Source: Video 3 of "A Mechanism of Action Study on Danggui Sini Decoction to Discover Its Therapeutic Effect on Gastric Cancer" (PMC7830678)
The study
The authors examine how DSD, a seven-herb Chinese medicine formula, acts, using network pharmacology, mouse xenografts and assays on two cultured human gastric cancer lines, SGC-7901 and AGS.

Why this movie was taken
It appears to belong to the cell motility assay, in which cells with or without DSD (150 µg/ml for SGC-7901, 165 µg/ml for AGS) were followed by time-lapse for 24 h on an Operetta CLS system, 20x long-working-distance objective, 37°C, 5% CO2. Which line and treatment this file shows is not stated; by file order it may be untreated AGS, but this is unsure. Single panel. Imaging is digital phase contrast, without a fluorescent marker: cells are bright on a dark background. The coloured outlines, lines and arrows appear to be software segmentation and tracking overlays; the paper does not explain the colours. 37 frames; frame interval and scale are not given.

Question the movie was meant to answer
How do individual cells move over the recording, and how far do they travel?

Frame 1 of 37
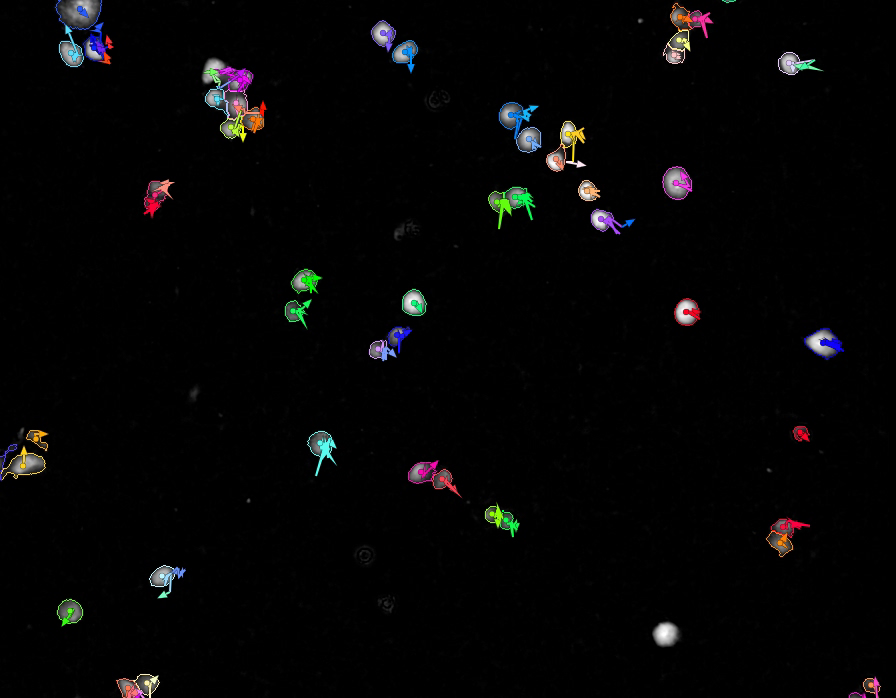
These are human gastric cancer cells, SGC-7901 or AGS, sparsely plated so that each can move without being blocked by a crowd. In adherent epithelial cancer cells generally, crawling depends on actin polymerisation pushing a lamellipodium forward, integrins gripping the substrate, and myosin II pulling the rear along, while cadherin junctions tether neighbours to each other. The recording asks how far each cell gets when these processes compete over hours; a treated culture would show whether DSD weakens them, but this file's treatment is unknown.

At the start most cells are compact and rounded, with few elongated bodies and no obvious broad lamellipodia. Digital phase contrast reports optical thickness, so the brightest round cells are probably tall and weakly spread, perhaps recently seeded, entering mitosis or dying; thin protrusions could go undetected. Many cells sit in touching pairs, and one group holds about seven. The pairs may be daughters of recent divisions or cells that have adhered, which one frame cannot settle.

No movement can be seen yet. Track lines already extend from the cells, so the software probably drew entire paths in advance. If so, most cells will wander within a few cell diameters, with frequent turns and no shared direction, as expected without a guiding gradient.

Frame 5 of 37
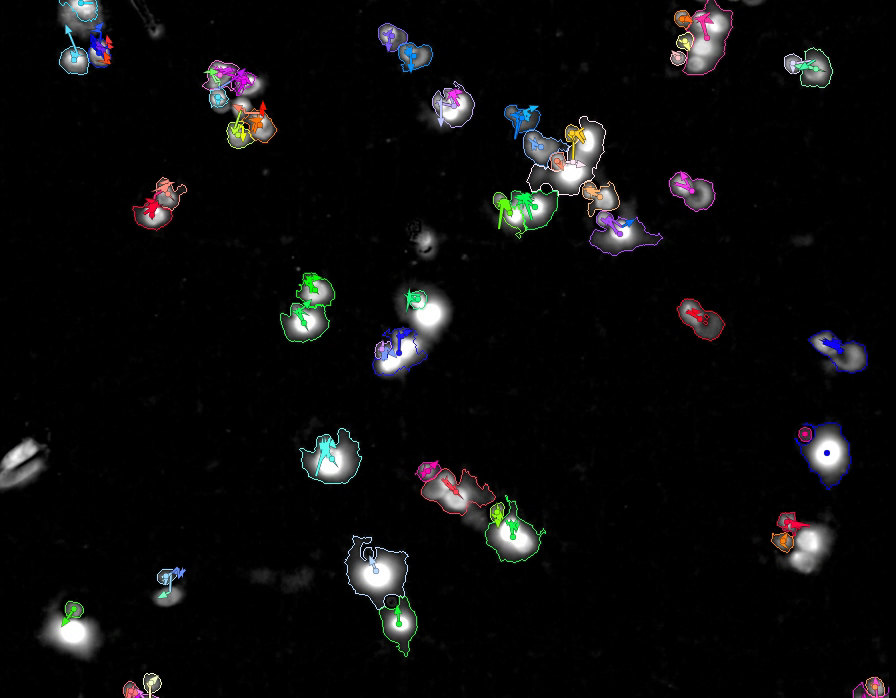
The attached cells barely travel during this interval, but some rounded ones change. Through frame 4 most bodies stay within a fraction of a cell width of their starting places and most touching pairs stay together. In the upper field a faint double ring from frame 1 fills in as two touching bodies from frame 2, as two fresh daughters would while they flatten and regain phase contrast. The bright round cell low in the field becomes a ring in frame 2 and a double ring in frame 3, then is gone by frame 4. It probably rounded up, perhaps divided, and lost its grip; crawling away would have left it visible nearby. The left-edge cell turns from a compact oval to a narrower, slanted body, so its cortex and adhesions are being remodelled.

The sudden enlargement in frame 5 is probably not spreading or division. Many cells gain a second, offset image in much the same direction at once, and faint ring-like objects turn bright, pointing to faulty focus or phase reconstruction. Outlines and centres jump to these false bodies, so some track segments may be measurement jumps that inflate distance travelled.

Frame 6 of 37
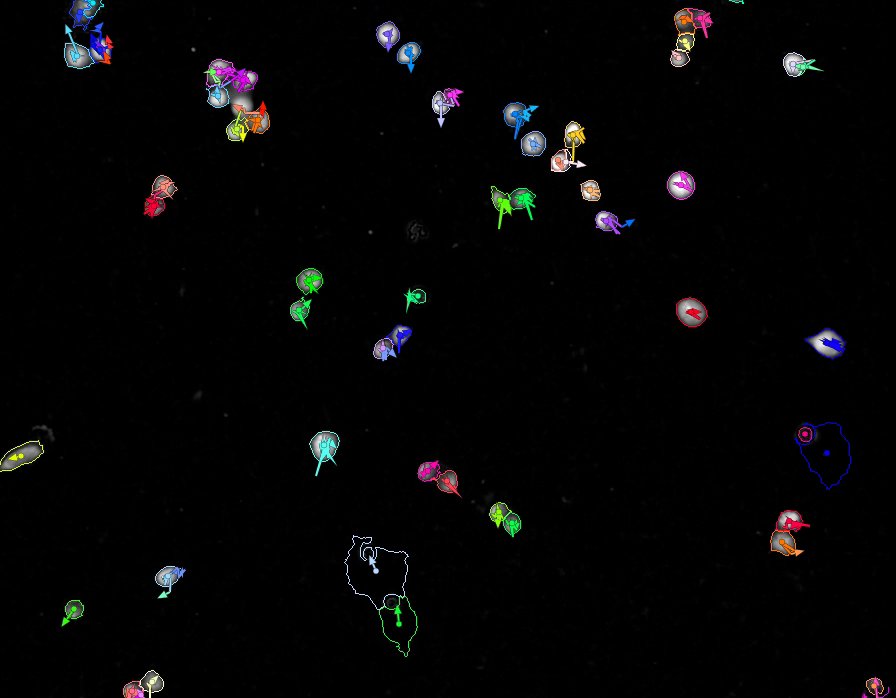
The cells are again compact and lie almost where they were before the disturbance, with touching pairs still together. Real spreading would have required large lamellipodia and new adhesions to form and then retract across many cells within one interval, so this simultaneous recovery strongly supports a focus or reconstruction failure in frame 5.

One change does not recover. The compact round cell near the centre, solid until frame 4, is now a small dim body inside a ring, while its neighbours are solid again. A cell that rounds up and becomes tall could lose phase contrast in this way, so mitotic rounding, loosening or death are all possible. The three large outlines that now enclose only faint rings may hold similar rounded cells, alive or dead, and their emptiness is not evidence of death.

The apparently merged group near the top centre again resolves into separate cells, so its fusion was false. A long, narrow cell at the left edge and a pointed one at the right suggest some cells are polarised, probably through uneven cortical tension and adhesion. Spurs on many tracks point toward the false frame 5 centres, adding path length without migration.

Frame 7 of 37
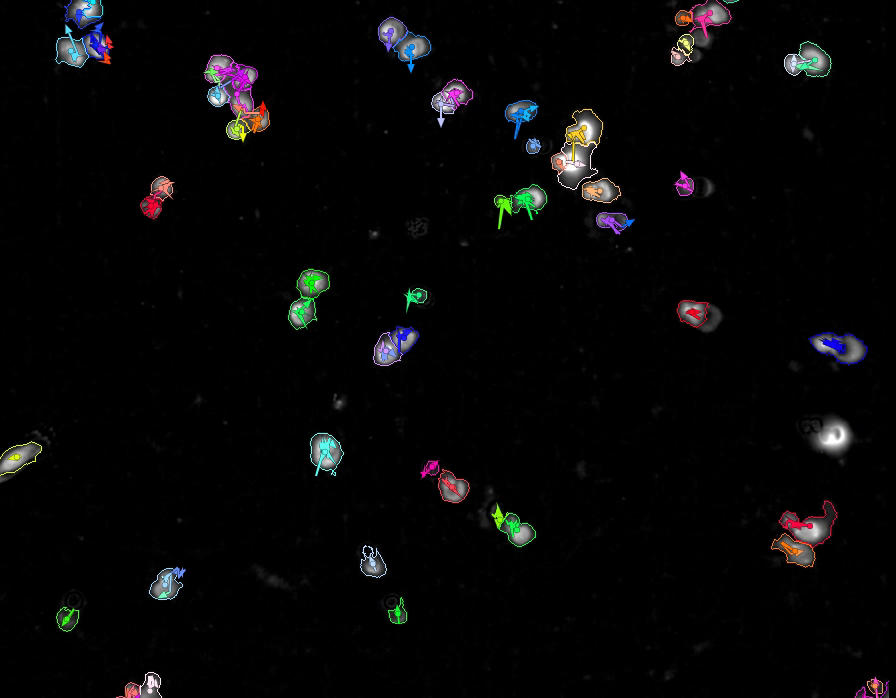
Rounding, not travel, is the likeliest real change here. Four compact cells, solid in frame 6, now show only a small dim body or ring: the upper-left cell of the central pair, the isolated lower-left cell, the isolated cell at upper right, and one of the two neighbours in the upper field. The round cell near the centre stays ringed. Cells that release the substrate and round up become tall, and the phase reconstruction probably fails on them; in other adherent cells this is typical of entry into mitosis, although detachment or early death would look alike.

The faint object at the right, a single ring until frame 6, now shows two adjoining rings, which could be two daughters.

The caution is that the frame 5 fault has returned: second bodies appear beside many cells at once, displaced by different amounts in different places, so a loss seen only in this frame would not count. Elsewhere the original bodies remain where they were, and the pointed cell's new rounded lobe is not a lamellipodium or a daughter. The centre shifts again add false distance to the tracks.

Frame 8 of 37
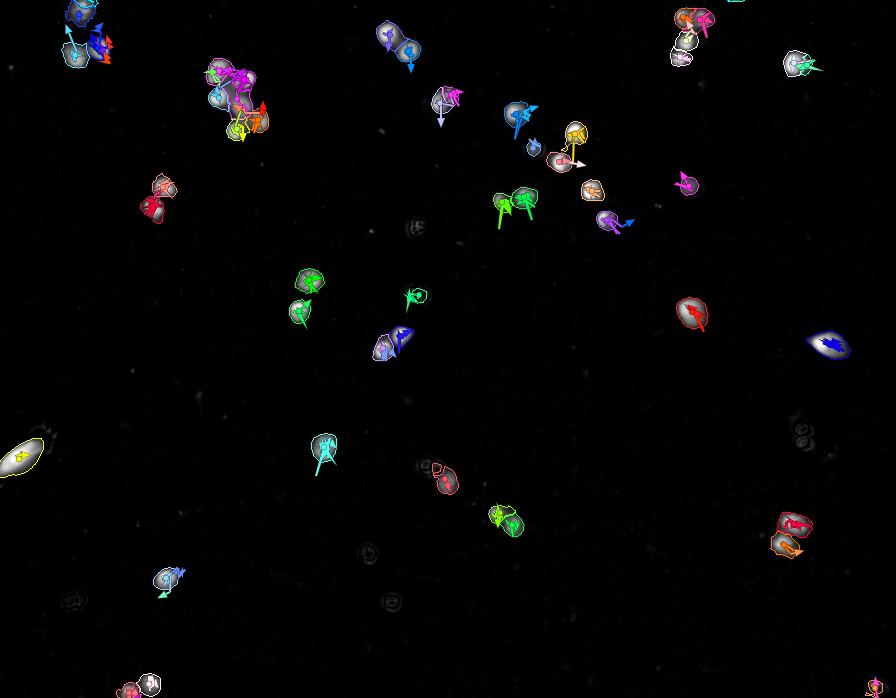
Several cells appear to be dividing while the rest keep their grip. With the duplicate bodies gone, the cells that faded in frame 7 are still ringed, so their change was not just the fault. The isolated lower-left cell is now two adjoining rings inside one outer halo, and the upper-left cell of the central pair is likewise two rings beside its solid neighbour. The single ring at the right has resolved into two abutting rings, one above the other. One rounded body becoming two touching ones of similar size in the same place is best explained by cytokinesis, although without a DNA marker it remains an inference.

The cell near the centre stays ringed, and the isolated upper-right cell and one upper-field neighbour remain small, dim bodies with halos, so their outcome is open: mitosis, loosening or death. Outlines cover some of these objects and miss others, so tracking does not follow the dividing cells reliably.

Nearly all other cells make no net progress. The pointed cell is a single tapered body again, so its lobe was neither protrusion nor daughter; it and the left-edge cell stay elongated without crawling.

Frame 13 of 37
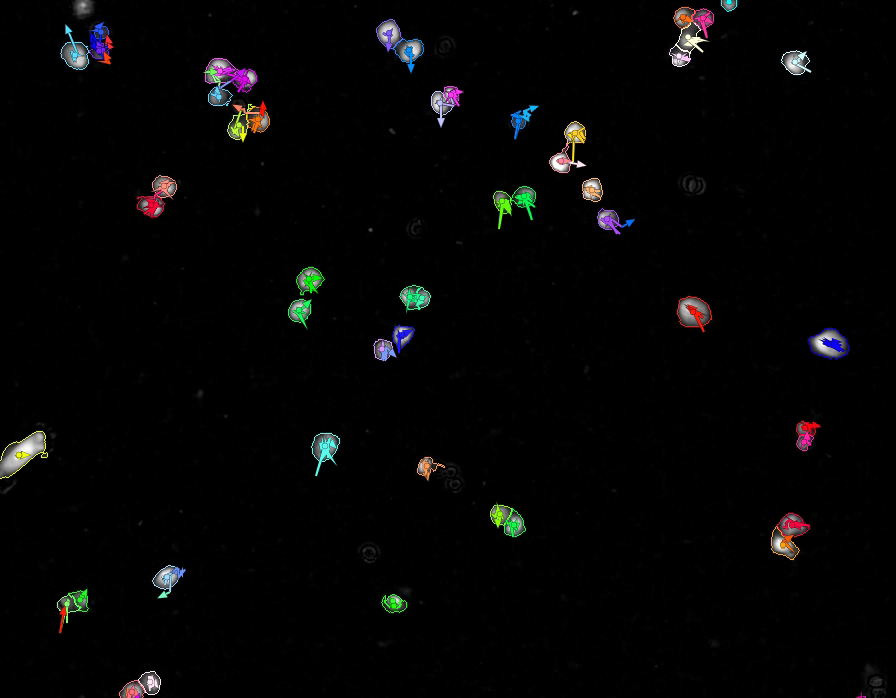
Cells divide here rather than migrate. The two rings at the lower left fill in as two touching bodies by frames 10 to 11, and the stacked rings at the right become two bodies in frame 9. The ringed cell near the centre becomes two abutting lobes by frame 10. In the central pair, one daughter of the first cell is solid from frame 10 while its sister is still ringed; the second cell then rounds into one ring in frames 11 and 12 and shows two by frame 13. Daughters stay where the mother sat. In HeLa cells, mitosis weakens adhesion to matrix but strengthens adhesion to neighbours (PMC10104879), which would fit this.

The isolated upper-right cell shows two rings by frame 10, so its loss of signal looks like division rather than death. The body between the halves of the larger cluster shrinks in frame 11 and is a ring by frame 12, so the gap there is probably a rounded cell. The upper-field neighbour that shrank in frame 7 is gone by frame 13, leaving no ring, so it probably detached or died.

Other cells hold their positions. The left-edge cell has lengthened by roughly a fifth since frame 8, as if spreading along its axis.

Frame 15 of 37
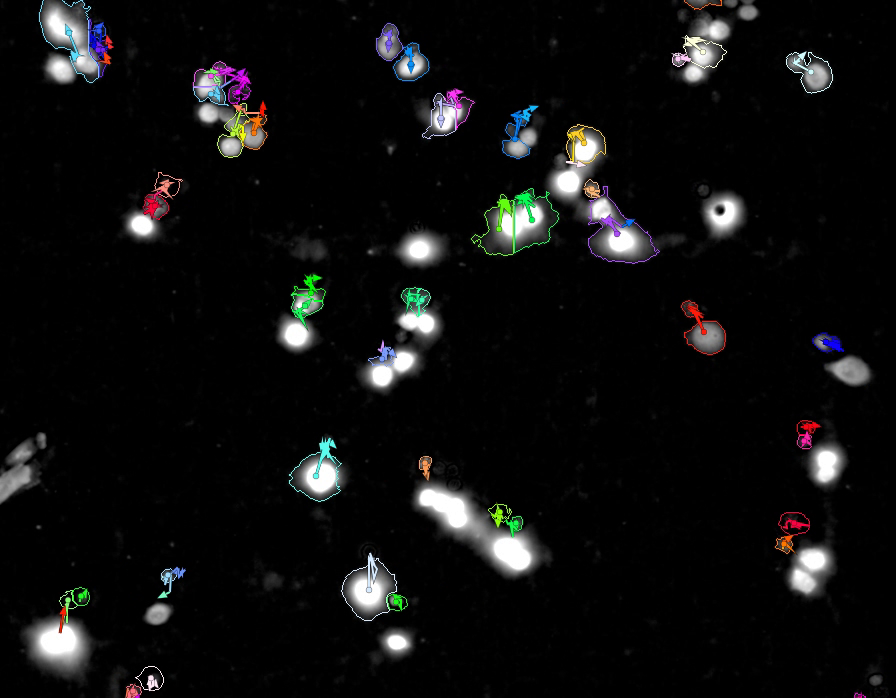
Divisions continue among cells that otherwise hardly move. In frame 14 the second cell of the former central pair remains two separate rings, and the upper-field cell that rounded by frame 12 now appears as two overlapping rings. In the gap of the larger cluster the single ring has given way to a wider ringed area, as if that rounded cell is splitting too. The other bodies barely shift between frames 13 and 14 and pairs stay in contact.

The abrupt swelling in frame 15 is the optical or reconstruction fault again, stronger than before: bright copies appear below their sources, veering outward on both sides and lying farther off lower in the field, while dim originals stay behind. Cells crawling toward a cue would not leave such originals or jump all at once.

The copies are useful because rounded cells that normally show only rings become solid in them. The dividing upper-field cell and the central two-lobed cell each give two bright masses, so both really are pairs. The tapered right-hand cell is still tapered, so its polarity persists. Several outlines and track points have moved onto the copies, and those steps should not count as migration.

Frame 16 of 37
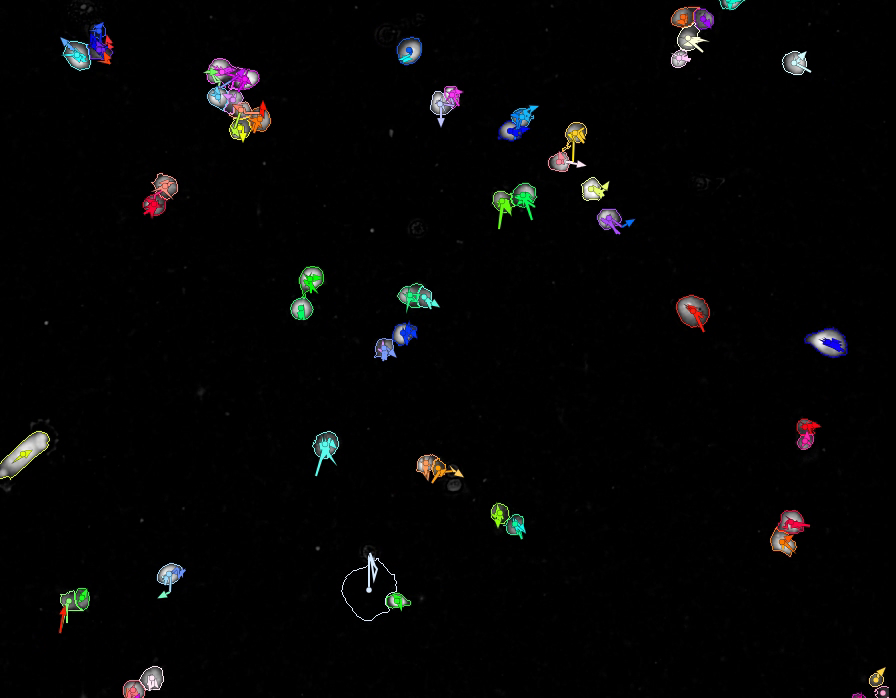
Daughters of recent divisions are settling beside each other. In the larger cluster, two bodies now lie where one central cell rounded up, so the group has gained a cell and closed its gap. The upper-field cell that showed two rings in frame 14 is now two touching solid bodies. In the former central pair, the second daughter of the first cell has filled in, and one daughter of the second cell is a dim disc while the other is still ringed. The two abutting lobes near the centre are separate cells. In each case one body rounded first and two appeared in its place, which favours cytokinesis over hidden neighbours or arrivals.

At the top, one of two touching cells has become a ring while its partner stays solid, so it is probably rounding or letting go.

As the bright copies vanish, nearly every other body reappears at its dim original's position, so frame 15 recorded no migration. The left-edge and tapered right-hand cells keep their axes without clear travel. One ring low in the field keeps an empty outline that should not count as a moving cell.

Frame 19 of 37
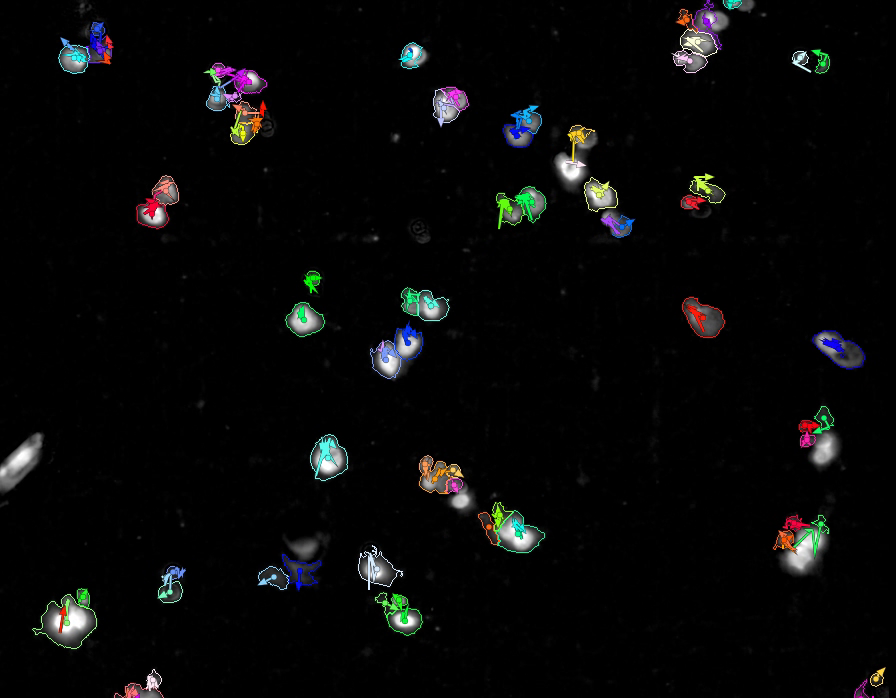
Proliferation goes on while crawling stays minimal. By frame 18 the former central pair is a row of four abutting bodies, two from each original cell, because each was seen to round into one ring, split into two and refill. A new group now rounds: in frames 18 to 19 the upper cell of the pair left of centre shrinks inside a halo, and by frame 19 the isolated cell at far upper right and one lower-left cell have shrunk too. A cell at the lower right of the larger cluster shrinks by frame 18 and shows two rings in frame 19. The long-ringed upper-right cell begins to refill as two small bodies.

Not every rounded cell divides: the ringed cell of the top pair is a small disc in frame 17 and gone in frame 18, leaving its partner alone, so it probably detached or died.

The enlargement in frame 19 is again the optical fault, with offset copies strongest in the lower field. The crescents there are not reliable evidence of spreading. A milder version in frame 17 makes the tapered cell oval and gives a small lower cell a tail, yet both recover by frame 18, so neither shows a lasting protrusion.

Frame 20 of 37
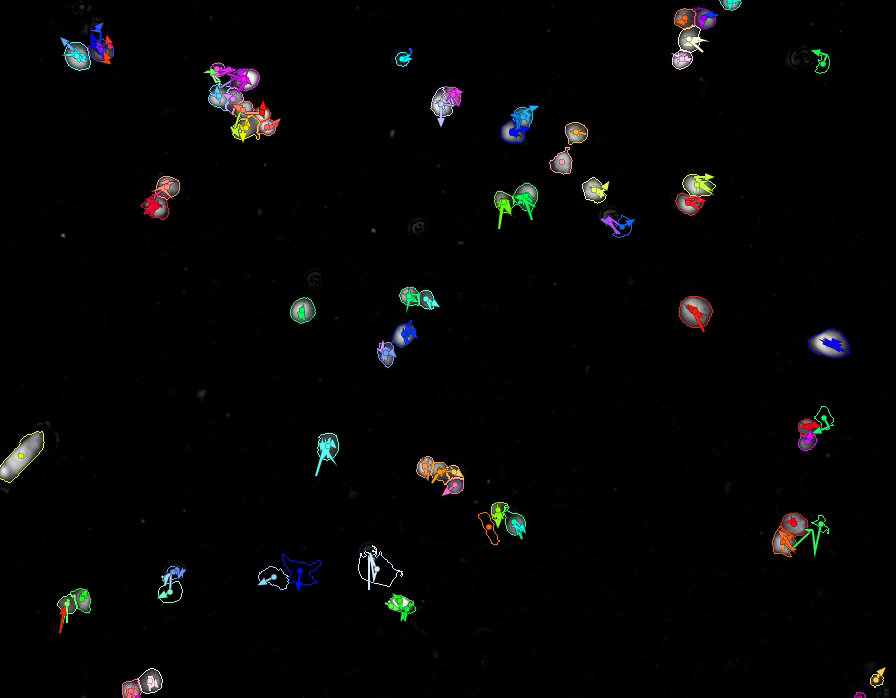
Two more divisions are completing and others are under way, while cells stay anchored. In the larger cluster two separate bodies now stand where frame 19 showed two rings, so the faded cell divided and its daughters stayed in the group. The isolated upper-right cell, ringed since about frame 7, is now a touching pair. The far upper-right cell shows two rings. Below the upper-right group, one cell is ringed, as are the upper cell of the pair left of centre and the isolated lower-left cell. Their neighbours are not displaced, as expected if they round in place. The remaining cell of the top pair has also shrunk to a small disc with a halo; it may be entering mitosis or losing its grip as its partner did.

As the offset copies vanish, most other bodies return to the places of their dim originals. The crescents low in the field leave empty outlines, so they were not spreading cells.

A thin bridge again links two upper-field neighbours. The same link is visible from the first frames, so it is a lasting tether or process, perhaps a remnant of an earlier division.

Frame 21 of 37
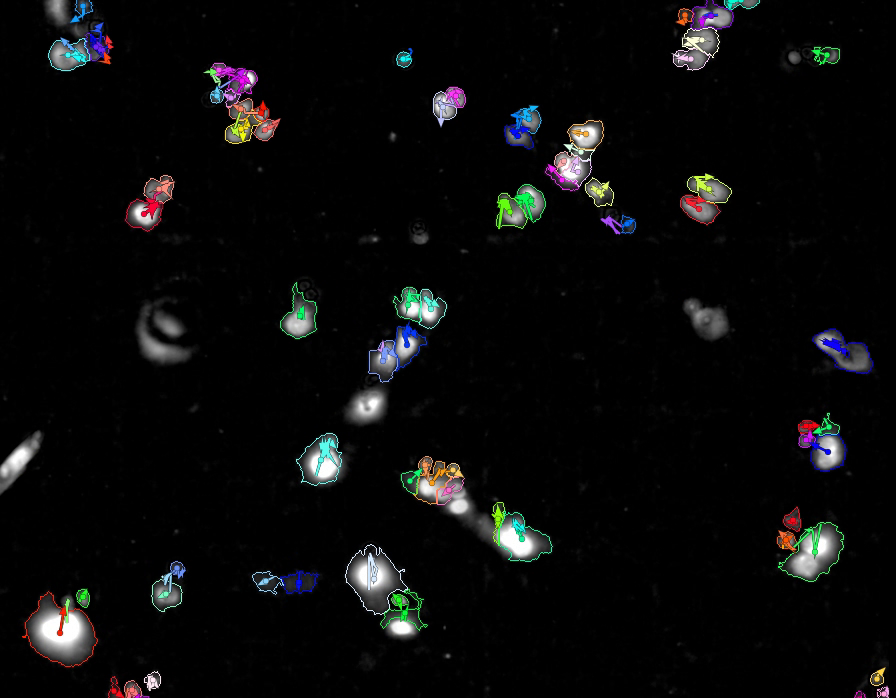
Cells are dividing underneath a renewed optical fault. The ringed upper cell left of centre now shows two adjoining rings beside its solid partner, and the far upper-right cell is resolving into two bodies. One cell on the left side of the larger cluster has shrunk inside a halo, probably starting to round. These changes affect single cells, whereas the fault affects the whole field.

The sudden swelling is the fault: small, dim original bodies persist near their frame 20 positions while bright copies sit mainly below them, farthest away low in the field. The row of four still shows separate small bodies above a fused bright mass, so its cells have neither merged nor spread. The large round cell at the right dims and shows a small body beside it, but this cannot be read as division, blebbing or lysis while copies are present. The tapered cell's second lobe is likewise no protrusion.

The left-edge cell looks thinner yet keeps its long axis. The bridge between the two upper-field neighbours is obscured. New bright bodies, including one below the central pair and a crescent at left, have no clear sources and are not evidence of cells arriving by crawling.

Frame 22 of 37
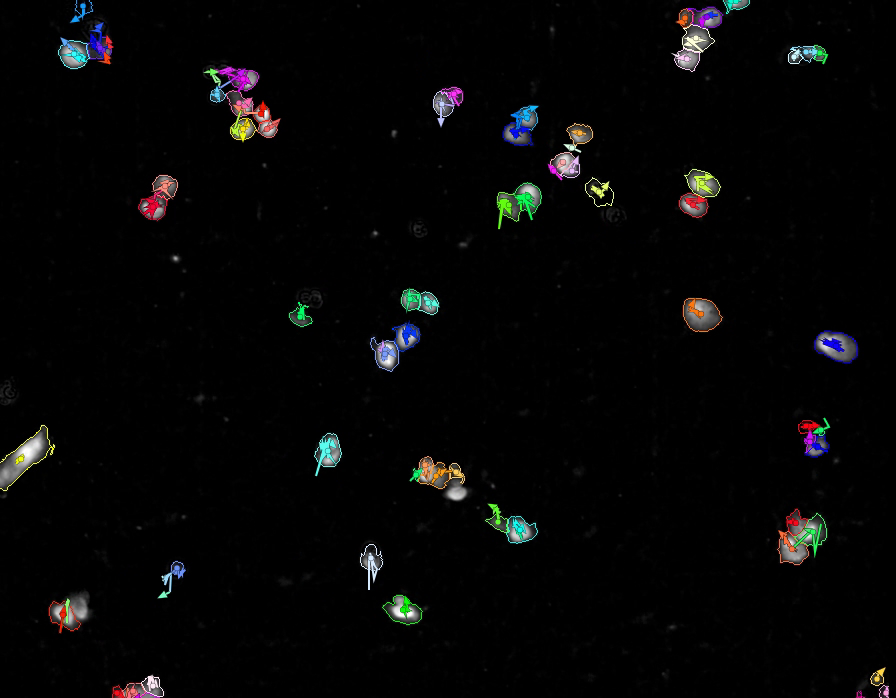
The proliferating cells keep their places as the field recovers. The upper cell left of centre is now two distinct rings touching its dimmer partner, and the far upper-right cell is two abutting bodies, so both have probably divided. In the larger cluster the upper-left cell shows two rings and the cell below it is a small body in a halo. One upper-field cell has just faded to a ring inside its outline, and the ringed cell beside it is still rounded; both look like cells rounding up, though neither has yet split.

The last cell of the top pair, a small haloed disc in frames 20 and 21, is gone without a ring. Both members of that pair have now rounded and vanished, which favours detachment or death over division.

The large round cell at the right is a single smooth body again, so its dimming in frame 21 was not division, blebbing or lysis. The tapered and left-edge cells keep their axes without travel. The bright body beside the row is its lower member, made brighter by residual copying, and the lower-left pair is the two daughters seen earlier. The left crescent and the body below the central pair vanish without obvious rings, so they were probably fault images.

